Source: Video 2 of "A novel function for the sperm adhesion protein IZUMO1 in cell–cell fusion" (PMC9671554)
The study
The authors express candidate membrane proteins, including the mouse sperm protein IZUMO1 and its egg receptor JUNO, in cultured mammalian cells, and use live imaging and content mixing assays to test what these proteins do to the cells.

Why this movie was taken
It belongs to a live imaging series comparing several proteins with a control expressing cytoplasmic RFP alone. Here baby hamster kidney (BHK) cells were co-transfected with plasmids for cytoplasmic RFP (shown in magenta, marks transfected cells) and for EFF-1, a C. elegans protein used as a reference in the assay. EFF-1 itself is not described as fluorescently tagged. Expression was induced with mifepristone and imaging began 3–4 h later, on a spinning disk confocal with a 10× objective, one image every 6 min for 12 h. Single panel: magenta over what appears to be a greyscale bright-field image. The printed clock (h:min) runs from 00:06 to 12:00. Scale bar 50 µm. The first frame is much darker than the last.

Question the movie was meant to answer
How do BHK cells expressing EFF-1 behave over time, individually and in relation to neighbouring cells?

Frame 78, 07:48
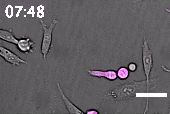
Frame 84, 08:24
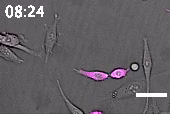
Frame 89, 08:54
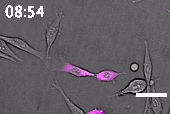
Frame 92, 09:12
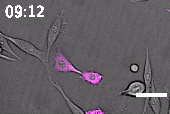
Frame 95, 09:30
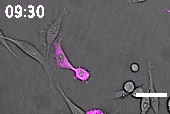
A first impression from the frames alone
Two RFP-positive sisters respread, move apart, then merge into a lasting binucleate cell. Seen: by about 07:42 one labelled cell is cleaved into two bodies. They rebuild nuclei, respread and move until the nuclei are about 50-55 µm apart, with a narrow, intermittently RFP-poor neck between them. The waist opens between 10:06 and 10:24, and two nuclei share one outline until 12:00. Known: EFF-1 on both membranes can fuse cells, and binucleate cells can also form when a cytokinetic furrow regresses. Inference: freshly divided sisters may be favoured partners because they carry matched fusogen and stay close, or EFF-1 may delay abscission so that the bridge reopens. The only labelled cells seen in full contact were sisters, so content mixing in this assay could partly report rejoining after division rather than meetings of unrelated cells. An unlabelled daughter's thread parted about 1 h after cleavage, whereas this pair merged about 2.5 h after cleavage.

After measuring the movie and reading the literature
Sister cells rejoin hours after dividing
A cell made to express a worm fusion protein divides, its two daughters spread and pull apart with at most a very thin neck between them, and about two and a half hours later they become one cell with two nuclei; the paper itself shows and describes this event.

The tests that would settle the mechanism (midbody or membrane marker, photobleaching one daughter, a cell-cycle block with EFF-1, an RFP-only movie) cannot be run on these files. What follows rests on one pair of cells.

The event is real. A BHK cell with cytoplasmic RFP and co-transfected EFF-1 enters mitosis and is cut in two by 07:42. The daughters rebuild nuclei, flatten and move apart until the nuclei are 55 µm from each other at 09:00-09:06, then approach: 31 µm at 10:00, 18 µm at 10:18, 13-18 µm to the end. The waist is visible at 10:06, broad at 10:12 and gone by 10:18-10:24. The first reader's description holds.

Whether the daughters were ever two sealed cells is not settled. A thin link is visible in most frames, and joining starts there. But at 08:12 and 08:18 the bright-field profile sits at background over about 6 µm, and RFP in the neck falls to 5-7% of the body at 08:54-09:00 before reaching 83% at 09:54. At 1.6 µm per pixel with coarse colour, neither side of this wins. The unlabelled neighbour that is touched leaves without lasting RFP.

The single other event supplied, with IZUMO1, also joins sisters; they stand visibly apart in several focal planes first, which makes it better evidence of fusion than this one.

The paper already reports the finding. Figure 3A shows this very pair, and the text says fusions typically occur between sisters several hours after cytokinesis, citing contact and shared cell-cycle stage. Figure 3B gives about 3.4% of 930 EFF-1 cells and 0.6% of 1,001 RFP-only cells (percentages read off the plot): background failure is unlikely to explain most EFF-1 events, but could explain any one. Reviewers raised tethers and failed cytokinesis. The authors answered with a cell-cycle block (IZUMO1 only) and two-colour content mixing (GCS1, IZUMO1, JUNO), neither of which includes EFF-1. The requested non-sister percentage was not supplied by the last review round.

So the first reader is partly right. Sister bias is the authors' own conclusion. The worry about rejoining applies to the live-imaging count; two-colour mixing uses separately transfected populations, so sister rejoining alone cannot make a mixed cell there. That EFF-1 delays abscission is possible and untested. Nothing new remains beyond a gap already named in review, so the score is low.

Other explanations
1) Late-regressing cytokinesis, EFF-1-independent (about 20%). For: link at the neck in most frames; RFP-only cells also score about 0.6%. Against: rate about five times lower than with EFF-1; in fibroblasts held in suspension and replated, most late-stage cells completed abscission rather than regressing (PMC5823655), though that is another cell type. 2) EFF-1 delays abscission or widens an existing tether (about 30%). For: joining at the neck; reviewers raised a tether. Against: two frames with neck at background; otherwise untested, as the FdUrd control exists only for IZUMO1. 3) Two overlapping cells mimicking fusion (under 3%). Against: single outline and shared RFP for over 1.5 h. 4) Fusion with the unlabelled neighbour touched from about 09:54 (under 3%). Its nucleus reads 5.0, 13.3 and 5.8 RFP units at 09:54, 10:06 and 10:24 against background 3.5, while overlapped by labelled lamella, then 2.9 at 10:48 and 2.6 at 11:18; the labelled body reads 48-78 over the same span. It leaves unlabelled from 11:06.

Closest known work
PMC9671554 (opened): same cells, same movie, same sister-bias statement and same explanation; the tether and failed-cytokinesis alternatives are in its review history. Left over: no sister versus non-sister counts, and no proof of abscission for the EFF-1 pair; these are gaps, not new findings. PMC5823655 (opened): stalled fibroblast cytokinesis, most sever the bridge under tension, normal adherent cells take 2-3 h; no fusogen. PMC4910772 (opened for a few search terms only; nothing on sister fusion found): binucleate cells after nanotube exposure, per abstract. Yu 2015 and Chan 2022, cited by the authors for post-cytokinesis fusion, not opened.

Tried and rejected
My first draft said that no clear gap ever appears in bright field; the axis profile at 08:12-08:18 went against that and I withdrew it. I also first implied that two-colour content mixing answers the worry for this movie; Fig. 2 has no EFF-1 arm, so it does not. Automatic RFP object counting flips between one and two objects (two at frames 79-82, 89-91 and 93), set by the threshold and blocky chroma. Neck width from RFP: too noisy. Unlabelled comparison division (cleaved about 09:18): thread unclear from 10:24, clearly parted by 11:12, so 1-2 h rather than a firm 1 h, n=1. Searches on sister rejoining and on EFF-1 in mammalian cells gave nothing closer than the source.

